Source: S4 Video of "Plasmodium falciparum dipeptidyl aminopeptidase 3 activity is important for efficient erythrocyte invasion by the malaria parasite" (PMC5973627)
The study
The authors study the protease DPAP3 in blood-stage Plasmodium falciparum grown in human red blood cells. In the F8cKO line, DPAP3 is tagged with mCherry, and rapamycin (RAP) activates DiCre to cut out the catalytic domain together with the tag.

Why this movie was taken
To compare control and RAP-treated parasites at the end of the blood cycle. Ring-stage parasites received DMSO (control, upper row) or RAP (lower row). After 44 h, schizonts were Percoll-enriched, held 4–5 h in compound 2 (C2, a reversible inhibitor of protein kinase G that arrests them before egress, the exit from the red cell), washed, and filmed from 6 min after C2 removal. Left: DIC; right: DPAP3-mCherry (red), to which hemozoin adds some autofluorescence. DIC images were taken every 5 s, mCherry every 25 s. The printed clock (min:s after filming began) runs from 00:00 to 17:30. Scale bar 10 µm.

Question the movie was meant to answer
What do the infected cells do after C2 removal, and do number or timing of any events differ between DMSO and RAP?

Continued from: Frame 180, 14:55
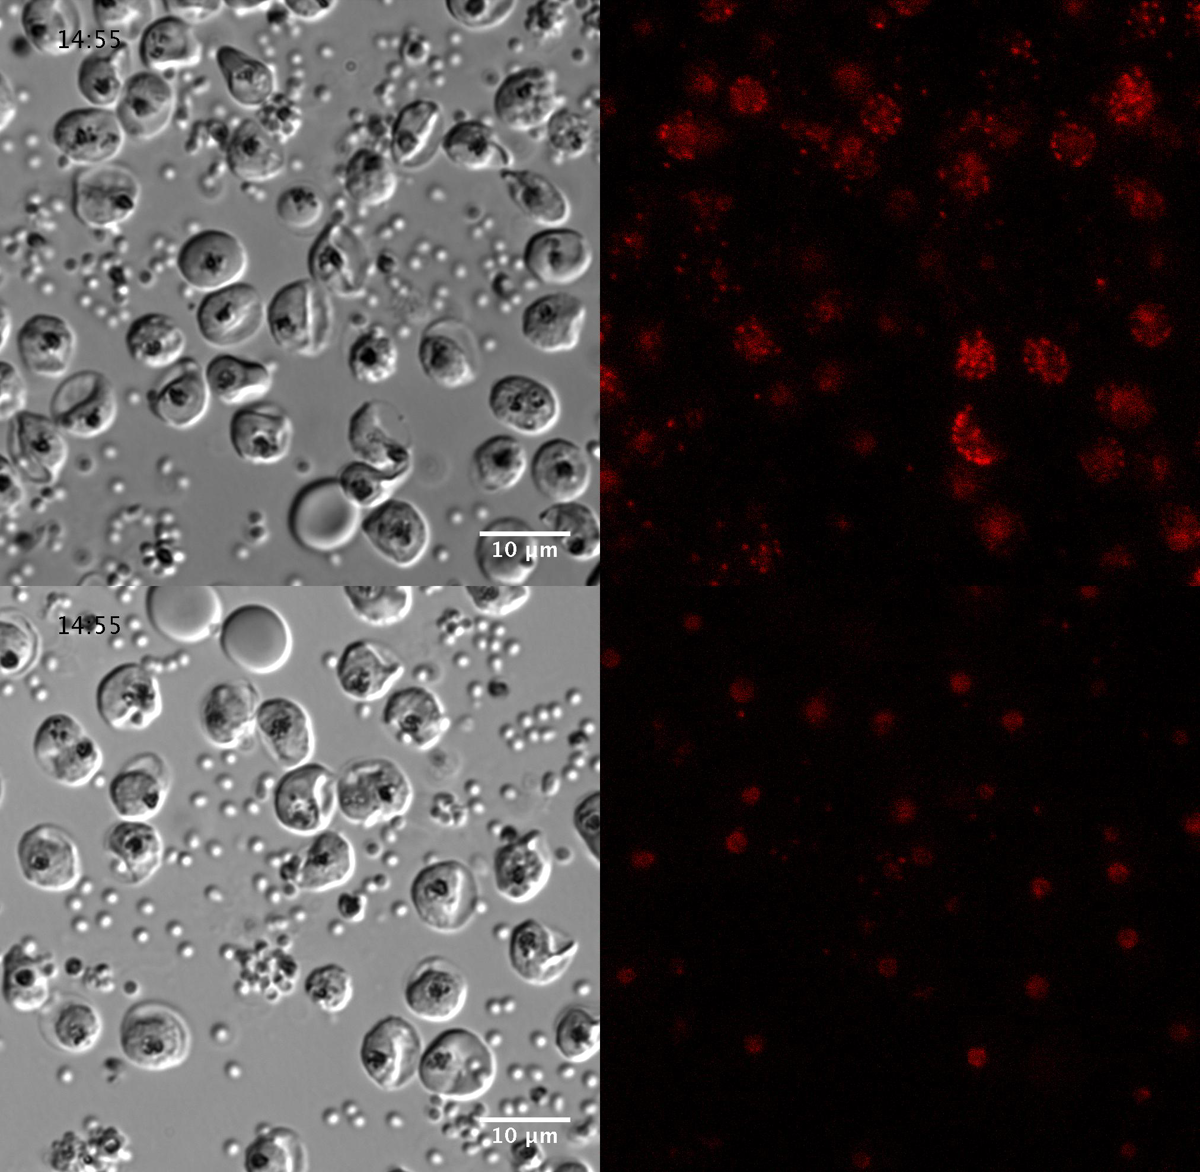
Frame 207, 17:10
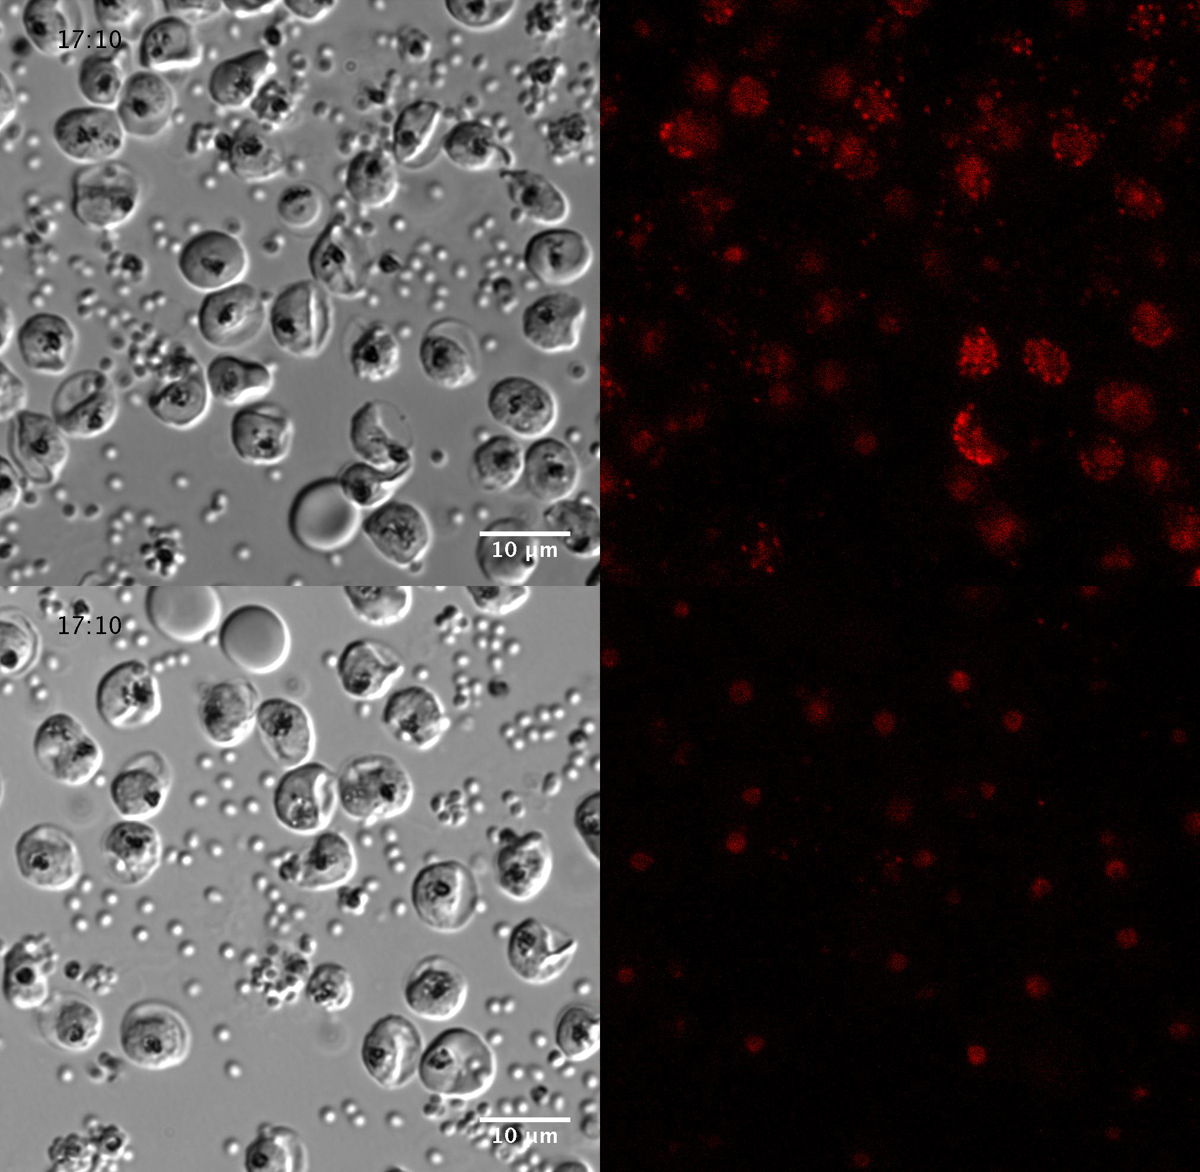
Egress continues in the control, while I see no clear new rupture after RAP. A lumpy control schizont held together until at least 15:20, then burst by 15:25 and spilled merozoites against its neighbour. Another kept a compact DPAP3-mCherry cluster at 16:00, burst between 16:05 and 16:10, and left only scattered merozoites and faint puncta by 16:25. Most of its tagged protein was thus still in place within half a minute of rupture.

The control schizont that lost its pale rim remains packed and bright more than two minutes later, so if its red cell membrane has collapsed or leaked, that alone has not freed the merozoites.

After RAP, the old merozoite clump drifts toward a small intact schizont without dispersing, and I see no clear invasion in either row. The tally is now roughly 14–15 control and 11 RAP-treated ruptures. More schizonts occupy the control field, so the ruptured fractions look similar, about a quarter each. The RAP-treated pause since about 12:50 may mean its ripest schizonts burst early.

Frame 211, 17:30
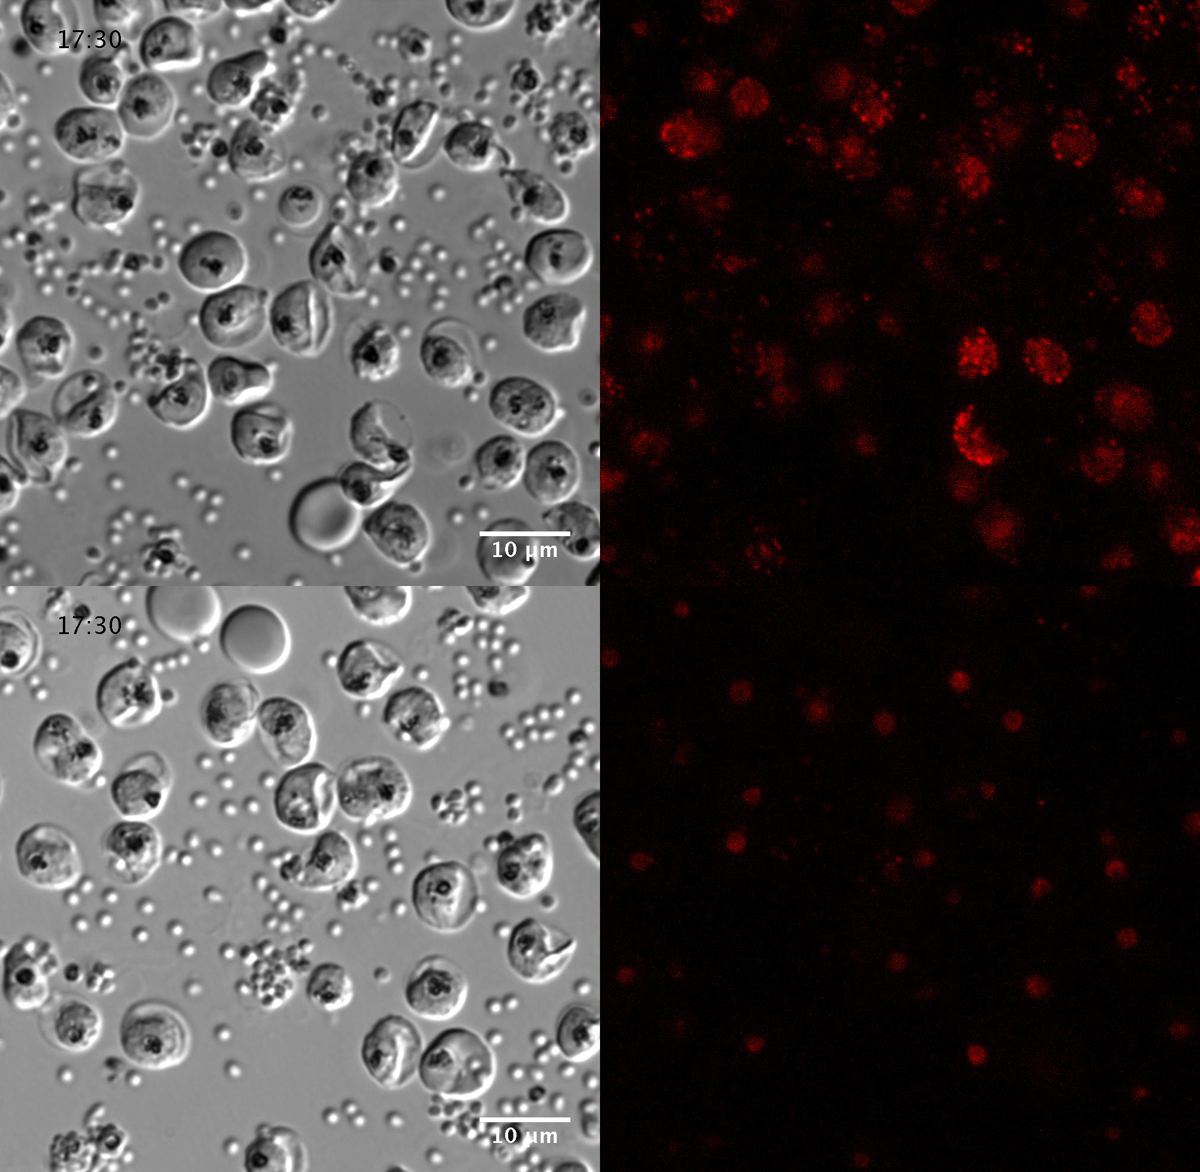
Neither culture shows a definite new rupture in these last 20 s. Freed merozoites mainly drift, and a loose control group near the field edge has thinned, leaving a pigmented residual body. The control schizont without a pale rim is still packed and bright with DPAP3-mCherry, so whatever its red cell membrane has undergone, its merozoites remain held together. The old RAP-treated clump also persists beside the small intact schizont, but no longer clearly drifts toward it.

By about 23.5 min after C2 removal, the tally stands at roughly 14–15 control and 11 RAP-treated ruptures, about a quarter of the schizonts in each field. DPAP3's catalytic domain is therefore not needed for rupture or for most merozoites to disperse, and its loss causes no obvious delay here, though one field each could miss a modest effect. Most schizonts in both rows remain intact, probably because they were less mature. I saw no clear invasion, so the movie cannot tell whether freed merozoites lacking DPAP3 invade normally.

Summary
Each schizont packs many merozoites around hemozoin inside two membranes, those of the vacuole and the red cell. From other work, active PKG triggers SUB1 release, and the two membranes then break in turn. C2 washout released that block. No schizont in view had ruptured by 01:10, though merozoites drifting in at the RAP-treated field's edge suggested a burst just outside it. The first visible ruptures came at about 02:25 in the control and 02:50 after RAP, roughly 8.5–9 min after washout. Many schizonts rounded up first; in some, merozoites then abruptly became distinct inside a cell that had not yet dispersed, probably at vacuole breakdown. Rupture scattered the merozoites, often within 20 s, leaving pigmented residual bodies.

Control merozoites kept DPAP3-mCherry in bright puncta until the last half minute or so before dispersal, or until their merozoites became distinct, then lost part of it and carried fainter puncta away. RAP-treated cells showed mainly a compact spot of hemozoin autofluorescence, except one unexcised schizont, which burst at about 03:10. Control ruptures continued to about 16:10; clear RAP-treated ruptures stopped after 12:50. Most schizonts were still intact at 17:30, probably because they were less mature.

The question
After C2 removal, schizonts in both cultures ruptured one by one and released merozoites. I counted roughly 14–15 control and 11 RAP-treated ruptures, about a quarter of each field, including the one unexcised RAP-treated cell. First ruptures came at similar times (frames 01:10–03:15), and RAP-treated cells led slightly until about 07:30. The control caught up by 08:15–11:50 and continued through 16:10.

The movie answers partly. It clearly shows that rupture and merozoite dispersal proceed without DPAP3's catalytic domain, with no obvious delay (04:30, 08:15, 13:00, 17:30). This agrees with a separate knockdown in which DPAP3 loss did not affect egress [PMC5839547]. One field per condition, crowded cells and approximate counts cannot exclude a modest difference, and I saw no clear invasion.

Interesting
1. DPAP3 seems to be partly released around vacuole breakdown, not well before. Two control clusters whose merozoites became distinct at about 09:00 lost roughly a third to a half of their DPAP3-mCherry by 09:30 while still packed, when intact neighbours kept theirs (also 04:55). The rest stayed as puncta in freed merozoites. Another tagged line also found DPAP3 both in the supernatant at egress and in free merozoites [PMC5839547]. It may therefore act during or after egress, perhaps in invasion. I am moderately sure, since defocus could exaggerate the loss. Test with a vacuole membrane marker and faster imaging, by blotting supernatant over time, and by scoring invasion by purified RAP-treated merozoites.

2. The wait from rounding to rupture ranged from about half a minute to more than six minutes despite shared release (a control rounded by 07:00 burst at 13:20; a RAP-treated cell rounded by 03:15 burst at 09:40). Once merozoites became distinct, the wait was shorter, about half a minute to two minutes. Rounding and vacuole breakdown may therefore be separate steps with separate triggers. I am moderately sure, since both are read from shape alone. Test with vacuole and red cell membrane markers, timing each step per cell.

3. Some merozoites stay clumped: a RAP-treated group that loosened around 06:50, another from the schizont that opened at 09:40, and a control cluster left by the field-edge rupture at about 07:40 all persist at 17:30. Membrane remnants or merozoite contacts may hold them, and since controls do it too, DPAP3 loss need not be the cause. The clumps are clear, the cause is not. Test with membrane dyes, gentle shear and blinded counts across many fields.

